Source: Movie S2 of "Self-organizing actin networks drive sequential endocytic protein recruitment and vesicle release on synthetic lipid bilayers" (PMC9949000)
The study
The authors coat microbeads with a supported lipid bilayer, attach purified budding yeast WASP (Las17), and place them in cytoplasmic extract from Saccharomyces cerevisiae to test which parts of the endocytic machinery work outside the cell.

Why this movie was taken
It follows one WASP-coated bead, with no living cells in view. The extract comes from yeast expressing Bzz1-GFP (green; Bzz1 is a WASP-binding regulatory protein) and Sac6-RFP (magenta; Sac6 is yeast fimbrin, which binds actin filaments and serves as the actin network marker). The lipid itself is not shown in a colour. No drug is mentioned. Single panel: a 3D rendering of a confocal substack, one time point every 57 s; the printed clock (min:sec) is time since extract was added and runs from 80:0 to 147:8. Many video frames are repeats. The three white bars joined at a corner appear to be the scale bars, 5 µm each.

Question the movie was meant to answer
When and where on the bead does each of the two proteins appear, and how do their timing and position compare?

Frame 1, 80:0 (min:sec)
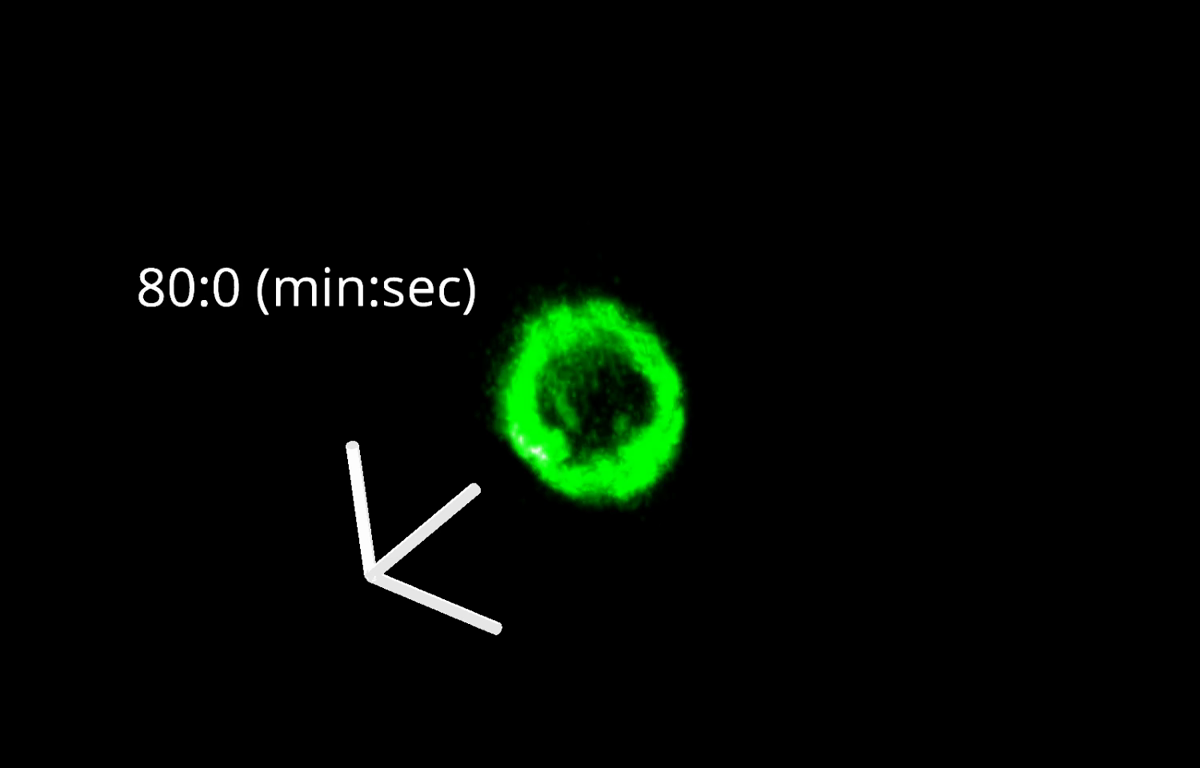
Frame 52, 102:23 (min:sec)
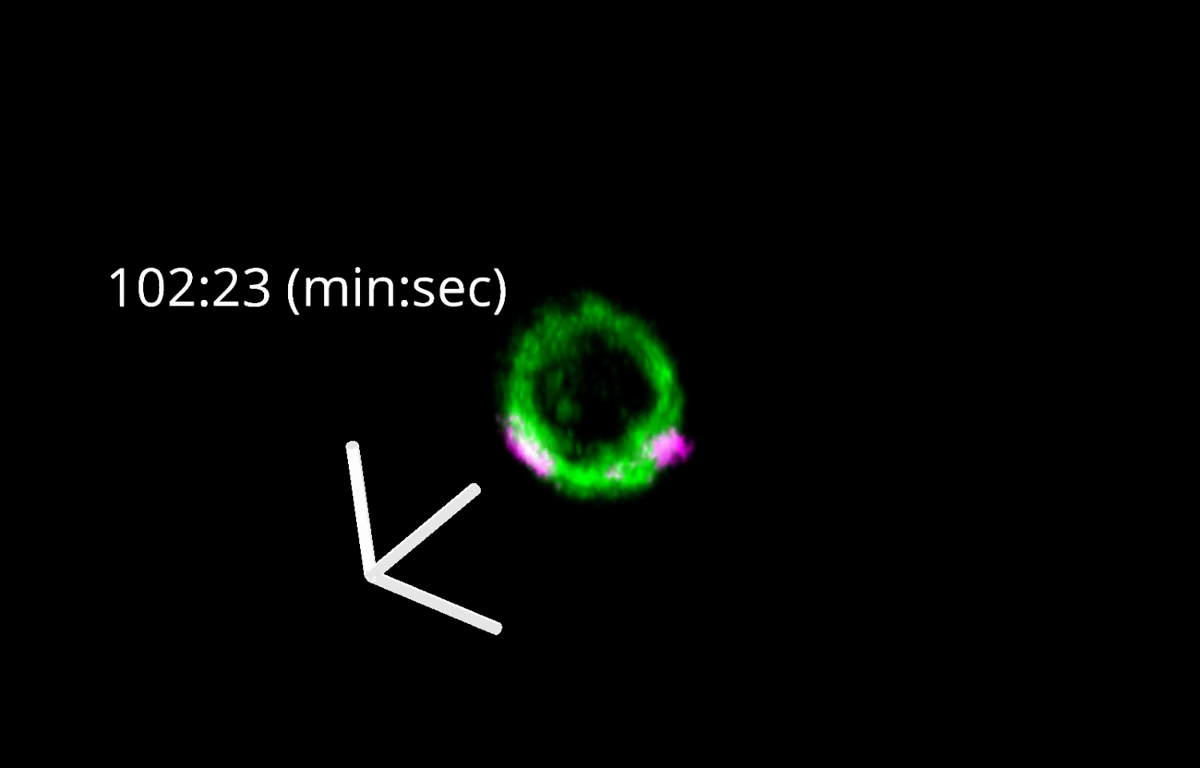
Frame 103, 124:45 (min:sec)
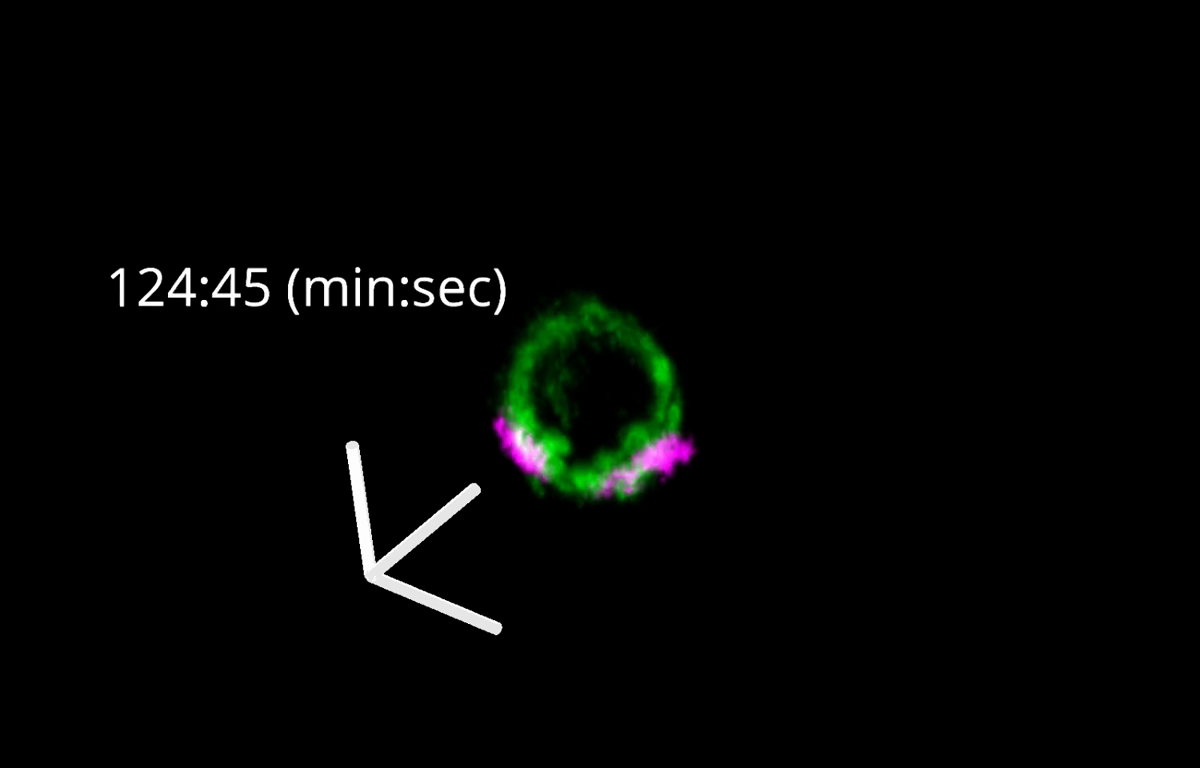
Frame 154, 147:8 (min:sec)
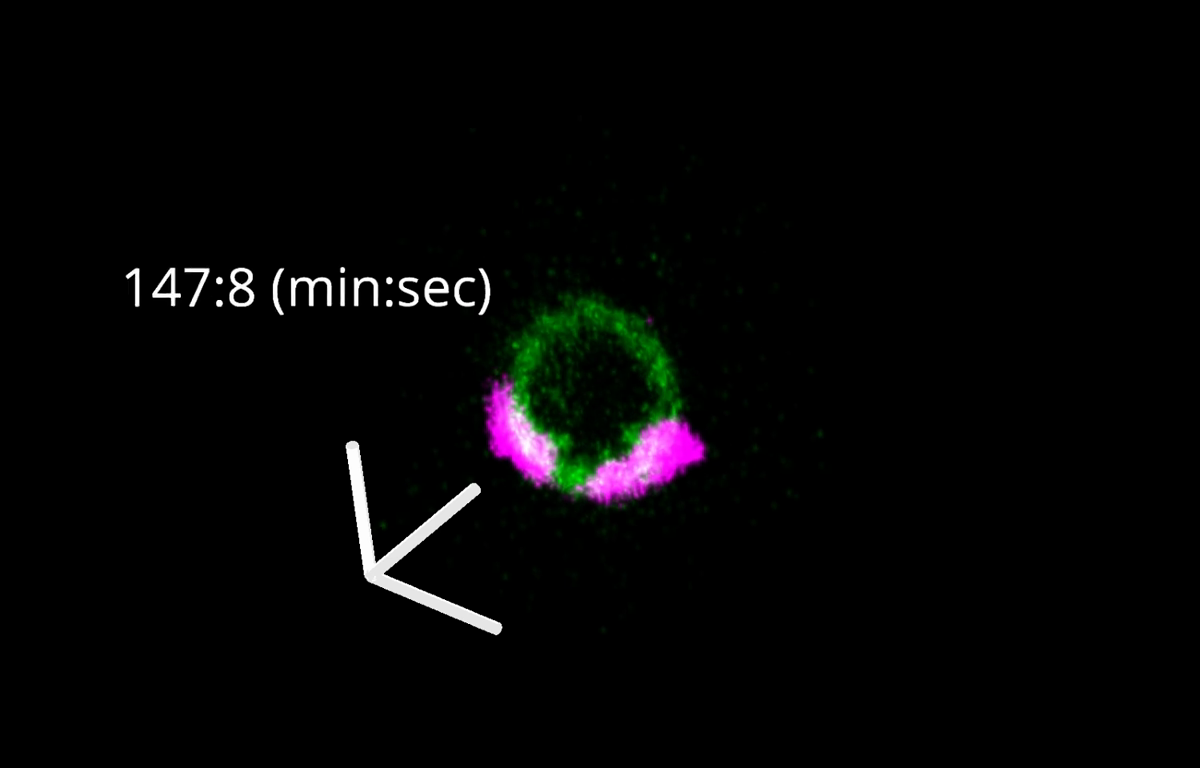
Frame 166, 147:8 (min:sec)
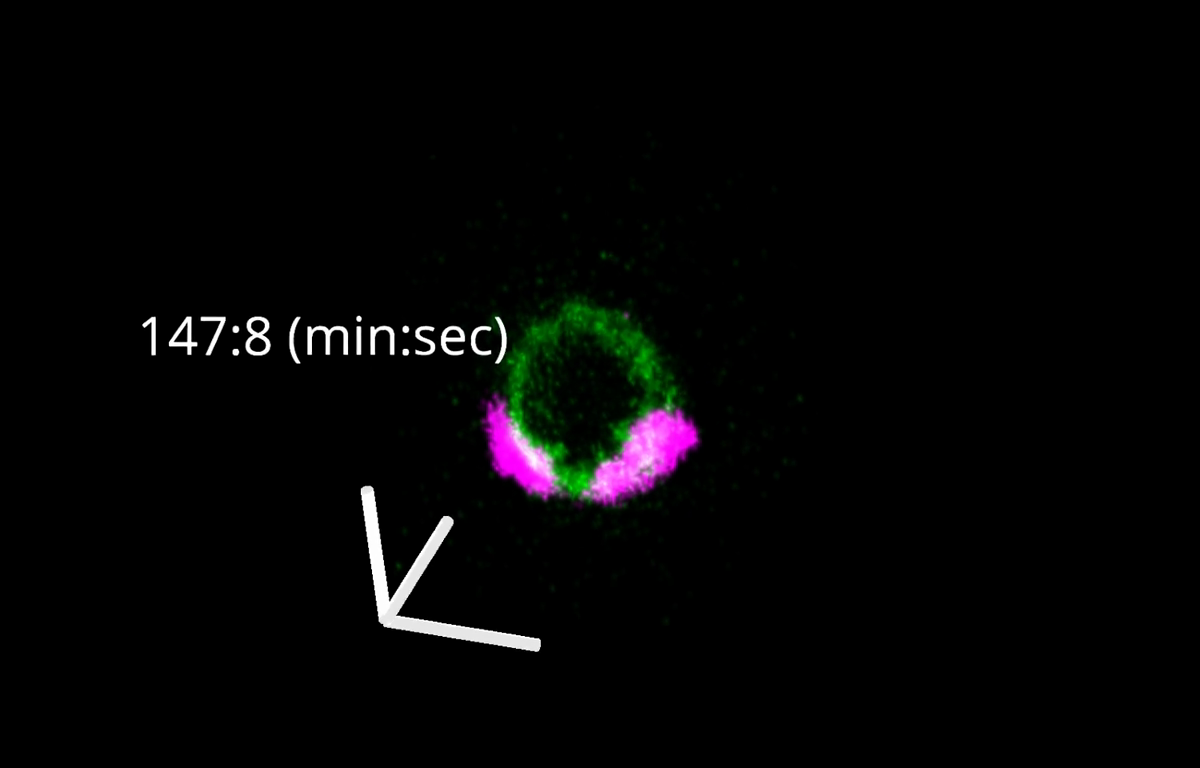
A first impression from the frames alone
Actin assembly breaks symmetry: two lasting sites on a broadly Bzz1-coated surface. Frames: Bzz1 surrounds nearly the whole visible shell at 80 min, but Sac6 builds up from only a first and then a second lasting site. Small specks between them later join the second, and the rest of the shell stays without a clear network. Known: Arp2/3 needs existing filaments to branch, so assembly can be self-reinforcing and switch-like. Inference: rare seeding followed by local amplification, or a threshold in Las17 or partner density, would turn a broad activator coat into discrete networks without pre-formed endocytic sites. Both sites arise in the half that was richer in Bzz1 at the start, which hints at a pre-pattern.

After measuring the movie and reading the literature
Actin starts where its regulator is densest
On the one bead where this can be measured, actin networks grew from two lasting spots on the side that kept more of the regulator Bzz1, a pattern the authors already report, and the movie cannot tell why those spots were chosen.

What cannot be tested comes first: Las17 and Arp2/3 are not labelled, and only one bead lets Bzz1 be compared with actin, so no cause can be shown.

The movie shows what the first reader described. Bzz1 surrounds the rendered bead from the start. Sac6, the actin marker, builds up at one site already present in the first frame and at a second that flickers in at 85-87 min and lasts from about 90 min. A neighbouring zone fills from about 104-113 min and joins the second site. The opposite side stays near background.

Three points need correction. First, the Bzz1 excess on the actin-forming half is weak in the first frame: the lower/upper ratio is 1.02, many pixels are clipped, and the brightest angle lies where actin never forms. The ratio reaches 1.23 by 84 min and 1.69 by 101 min. Second, the first site cannot test a pre-pattern, because its actin predates the movie. The second can: Bzz1 at 83-85 min predicts the angles of later Sac6 (rho 0.81, p 0.028; 0.71 without site 1), whereas the first frame alone gives 0.33, p 0.08. Third, the authors cite this movie for beads that failed to break symmetry.

Position is best explained by local activator density, and the authors say so: Bzz1 is polarised before actin, which starts from areas of high Bzz1 density; Fig. 2D shows both sites. Fig. S6C is consistent: Bzz1 is uneven even with latrunculin and no actin, and a dim-Bzz1 bead has no actin beside a bright one that does. It also shows that Bzz1 alone is not enough. Whether density sets a threshold or merely permits rare seeding followed by branching stays open; staggered onsets fit both. A Las17 threshold was already reported in living yeast by the same laboratory.

A lasting empty half is not a rule. Local Sac6 foci occur in 4 of 4 other time-lapses, but in one the whole visible bead becomes covered and two have several or broad patches. Bzz1 is readable in none.

One leftover: during the first ten minutes of measurable signal Bzz1 dims faster on parts of the patch-free side than in the zone actin later fills (0.64-0.79 against 0.89). Site 2 itself kept only 0.75, the contrast shrinks after 90 min, and drift or background subtraction could cause it. Sac6 flicker follows sharpness (rho 0.70), a further warning. I score this as a real pattern, already reported, with an untested mechanism.

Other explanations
1. Rare seeding plus self-amplifying branching, density only permissive: about 25%. For: staggered onsets (before 80, about 90, about 104-113 min) at similar Bzz1 levels, and outward spread of site 1. Against: near-global Sac6 rise in S6 and a uniform actin shell on a uniformly Bzz1-coated bead (Fig. S6C). Not separable here from a threshold.
2. Bead-preparation defects, Las17 clumps or contact with glass or a neighbour: about 10%. Not testable without Las17 or brightfield.
3. Rendering or focus artefact making the pattern itself: under 5%. Sustained growth at fixed angles argues against it, but tilt, substack and axial drift could produce part of the Bzz1 asymmetry.
4. Elastic-shell rupture: under 2%. No full Sac6 shell precedes the patches, and the authors cite this movie for beads that failed to break symmetry.

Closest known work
Nearest: PMC9949000 (opened, the source): same movie and same conclusion about polarised Bzz1; no seeding or threshold test on beads.
PMC5559269 (opened): same laboratory, living yeast; actin onset is switch-like at a threshold of Las17 and Vrp1. Differs: in vivo, Las17 measured.
PMC2738636 (opened, passages): symmetry breaking of actin gels on beads; notes that Arp2/3 nucleation is autocatalytic. Differs: mechanical model, not patchy onset.
PMC6834286 (opened, passages): actin shells from yeast extract on magnetic beads. Differs: a study of network stiffness, not of where actin starts.
PMC7707826 (abstract only): Wsp1 alone was thought to need existing filaments; Dip1 makes seeds. Differs: fission yeast.
PMC11648614 and PMC9361016 (abstracts only): N-WASP condensation or clusters on supported bilayers. Differs: other proteins.
PMC10235984 (published version of the source): could not be opened.
Left as new: only the timing detail in the novel case, on one bead.

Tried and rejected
Uniform bleaching as the whole cause of the Bzz1 asymmetry: intensity-matched unsaturated pixels differ early on, but drift may explain that. Growth-law fitting for self-amplification: not done, because red saturates late and flickers with focus. Repeating the Bzz1 test in S5-S8: not possible under saturated lipid, and Fig. 3A and S4 show mostly small crops. Specks that appear and vanish as a biological event: not claimed, because of the flicker correlation.

